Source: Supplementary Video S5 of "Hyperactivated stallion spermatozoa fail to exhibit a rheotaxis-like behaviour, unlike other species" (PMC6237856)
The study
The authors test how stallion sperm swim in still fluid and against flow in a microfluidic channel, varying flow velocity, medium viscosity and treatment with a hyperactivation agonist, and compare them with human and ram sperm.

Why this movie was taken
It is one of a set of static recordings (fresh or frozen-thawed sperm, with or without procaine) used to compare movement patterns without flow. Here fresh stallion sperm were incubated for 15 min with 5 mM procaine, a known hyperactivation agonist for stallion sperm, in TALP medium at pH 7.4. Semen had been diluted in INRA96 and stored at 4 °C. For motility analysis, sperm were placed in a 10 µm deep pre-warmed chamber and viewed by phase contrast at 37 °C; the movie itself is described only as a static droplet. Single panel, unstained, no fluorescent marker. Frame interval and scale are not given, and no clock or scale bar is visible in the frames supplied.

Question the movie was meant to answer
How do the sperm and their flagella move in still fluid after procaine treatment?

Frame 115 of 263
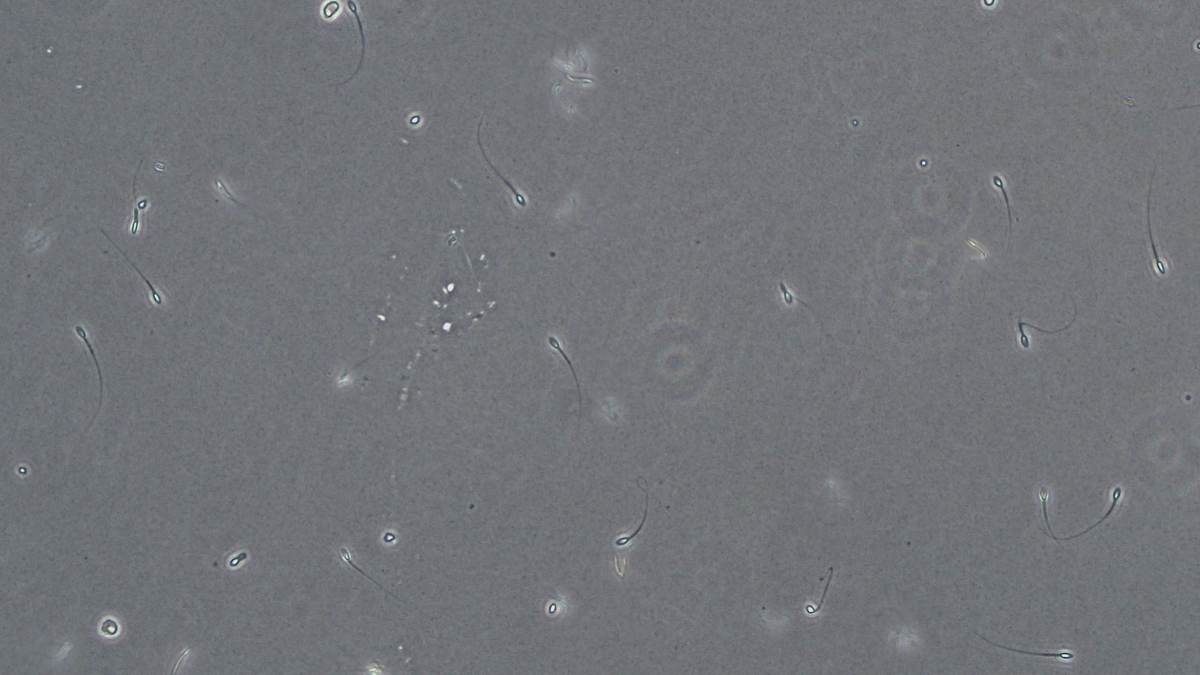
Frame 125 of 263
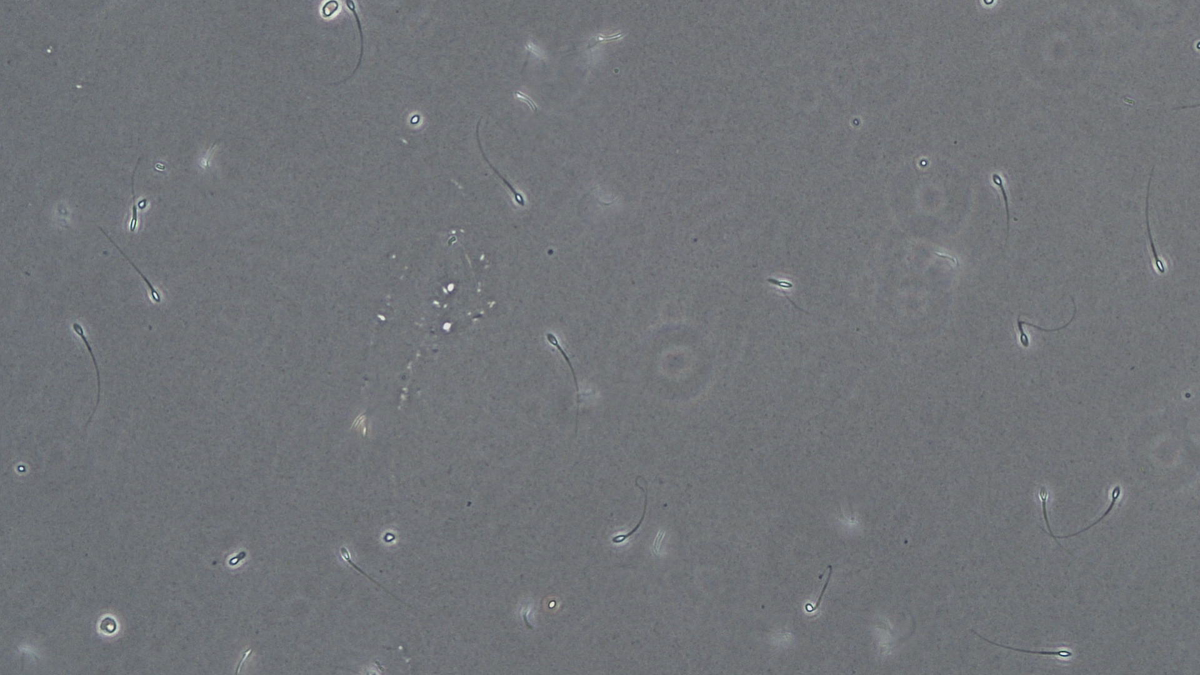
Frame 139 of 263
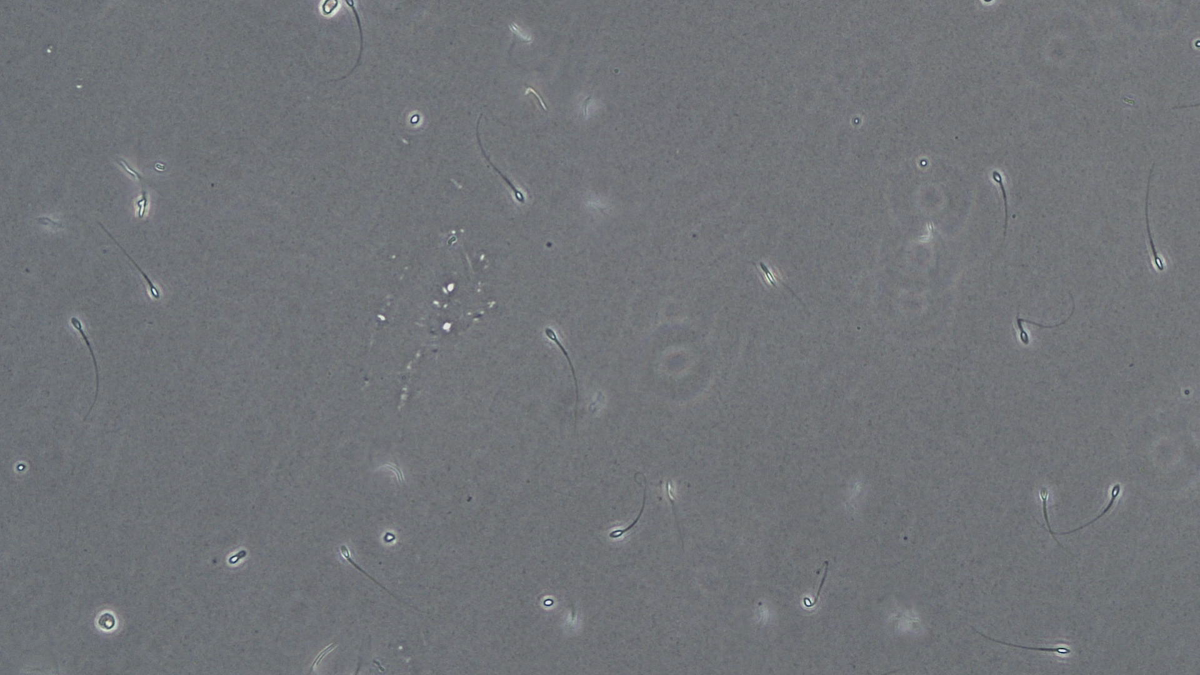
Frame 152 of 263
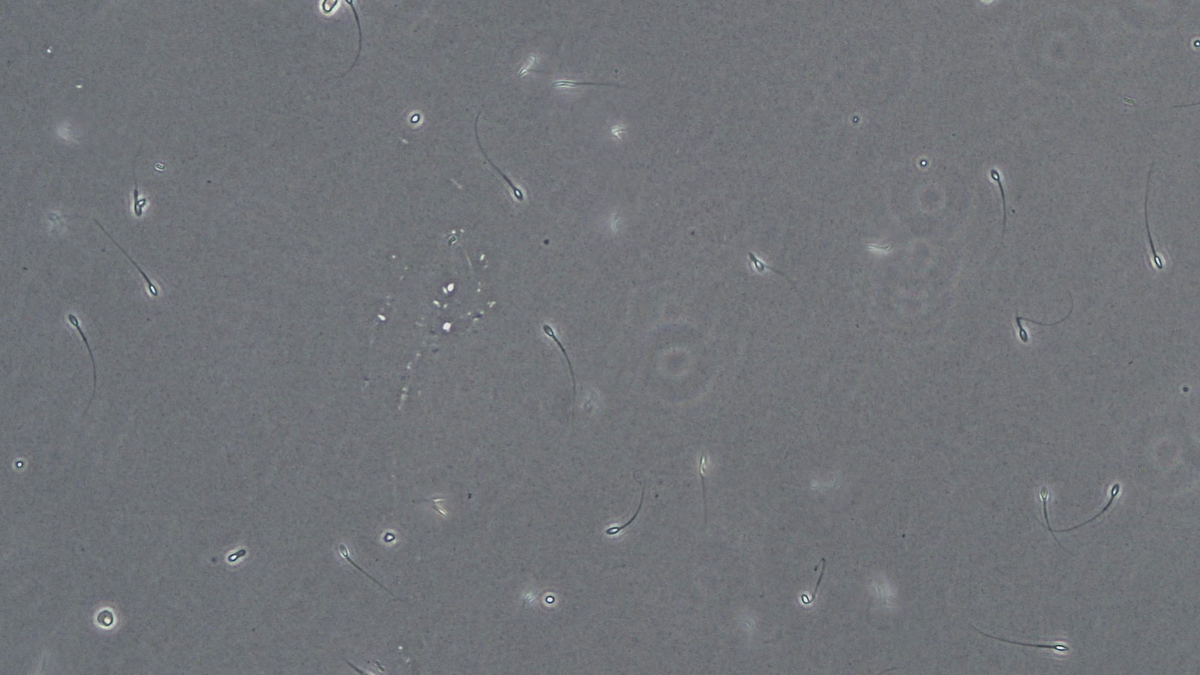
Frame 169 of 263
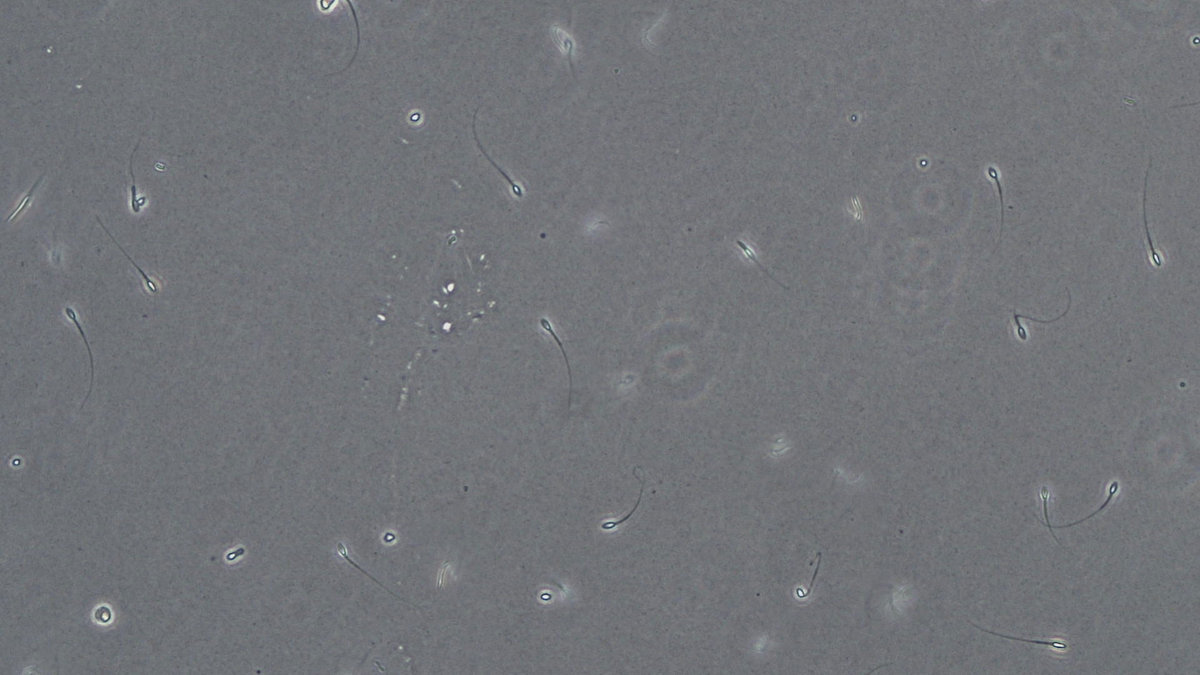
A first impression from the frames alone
Travelling sperm sharpen into a bright, narrow head with a straight tail at the ends of their swings, so the turning bias may flip by rolling. Seen: at about frames 139, 152 and 165 this cell points up, its head narrow and bright and its tail resolved straight behind. At about 158, 173, 186 and 200 it points down and right, its tail straight again. Between these moments the head is a pale smear and the tail is mostly invisible. The mid-field looper stays pale and shows no comparable bright phase in the sampled frames. Known: a flattened sperm head looks narrow and bright edge-on, and rolling can reverse the apparent side of an asymmetric beat. Inference: the bright phases may be edge-on passages of a half-roll that flips the turning sense, or brief pauses of the beat. Either would link the two swimming modes to one variable, whether the cell rolls or pauses.

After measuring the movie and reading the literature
Zigzagging horse sperm may roll at turns
In one movie of drug-treated horse sperm, four zigzagging cells sharpen into a bright head with a briefly straight tail around the ends of their swings, just as their turning direction reverses, while six circling cells do not, which fits but does not prove the half-roll already described in mouse and bull sperm.

Two kinds of movement stand out among the moving sperm in this movie. Some cells circle tightly, always turning the same way. Four zigzag across the field. The first reader noticed that a zigzagging cell turns sharp and bright at the ends of its swings. Frame-by-frame tracking confirms this, and three other zigzaggers do the same.

Across the four cells, the head is bright at 79 of 79 swing ends and the tail resolved at 72 of 79. Turning sense reverses in 69 of 71 pairs of legs. Because the window around each end fills most of a half-swing, timing rests on a phase test: brightness, head area, colour and tail visibility are all locked to the swing in 4 of 4 cells. The six circling cells never reverse and show no colour shift; their brightness passes the same threshold in 2 of 893 frames.

A half-roll would explain this. Turning the flattened head through edge-on makes it thin, and flipping a lopsided beat reverses the turn. A yellow shift comes before the slowest frame at 73 of 77 ends, and the head is on average 3-4 px wide then and 5-8 px when the tail is straight. But the thin-then-broad order held at only 47 of 77 turns, and some yellow frames lie away from the ends (14 of 38). Slowing alone sharpens any image, and the integrated signal cannot separate it from rolling. Roll angle and head face were not measured. I put half-rolling at about 60%, for these four cells only.

The large zigzag was found in no other static movie: 0 of 63, 0 of 12 and 0 of 16 moving tracks. The flow movie of fresh procaine-treated sperm could not be tracked. In the untreated fresh control, 29 of 37 cells turning both ways showed colour flashes against 0 of 11 one-way cells; frozen-thawed movies did not show the link.

The source paper plots a star-shaped stallion track (Fig. 6a) and calls it unique. Figure 5 and Supplementary Figure S9 give counts only. None of the parts examined mentions flashes, rolling or alternating turns.

The mechanism is already published. In mouse, bright heads and a linear waveform mark roll-driven reversals, including in hyperactivated cells. In bull, head-intensity pulses mark rolls and infrequent rolls flip the circling direction. What remains new is the same pattern in four stallion sperm. Whether it makes the star is untested; high-speed imaging that identifies each head face would decide.

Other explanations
1. Motion blur only (any oscillation is slow at its ends, so the image sharpens): about 25% as the whole story. For: peak falls with speed (rho -0.66 to -0.82 in z2-z4); integrated signal almost constant (CV 8%), which rolling would also give. Against: the yellow shift leads the slowest frame at 73 of 77 ends and fades while the head is still bright.

2. The beat pauses or its asymmetry switches sides without a roll: about 15%. For: tail resolved at 72 of 79 ends, often with a broader head. Against: it does not predict a thin coloured head beforehand, though that order held at only 47 of 77 turns.

3. Tilt or height change through focus without a half-roll: about 10% on its own. It explains colour, not reversal. Mouse sperm flash in abortive rolls too, so a flash does not prove a roll.

4. Camera artefact (frame blending, chroma error): below 5% for the main result. Multiple head copies inside a frame may be blending; their spacing hardly followed speed (rho 0.20), but that test is weak, so beats per leg are unknown.

These overlap: roll plus slowing is likely.

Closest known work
PMC4354980 (Babcock 2014, mouse; opened) is nearest. Same: lateral excursions alternate with roll between head faces, intensity peaks at or slightly before each change, and in hyperactivated cells a linear waveform and bright head mark the transition; non-rolling cells circle one way. Differs: faces were identified at 100-150 fps; one roll attempt per beat; non-rolling circlers also show intensity oscillations from abortive rolls, unlike the loopers here.

PMC8387022 (bull; opened): phase-contrast head-intensity pulses mark rolls; infrequent rolls flip CW to CCW circling. Differs: species, irregular roll intervals.

PMC6023239 (mouse holography; abstract only): alternating roll chirality tied to height excursions.

Left as new: the same pattern in four procaine-treated stallion sperm. No stallion report came up in six searches.

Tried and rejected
Integrated signal as a test of roll against blur: cannot separate them. Copy spacing inside frames to find beats: weak, left open. Sharp-reversal count as predictor of flashing: no relation in S5 (rho 0.15, p=0.60). Narrow-then-broad as a fixed sequence: held at only 47 of 77 turns, so demoted. S3 by turn-sense bias: the sign was opposite (rho +0.85, n=10), with all bursts small. With the automatic S5 tracks, 3 of 4 both-sense tracks exceeded the flash threshold; these tracks can include linking swaps and need not be the four zigzaggers. S8: detector failed. One run stopped on a syntax error. Frame interval is unstated; 25 fps is a guess.

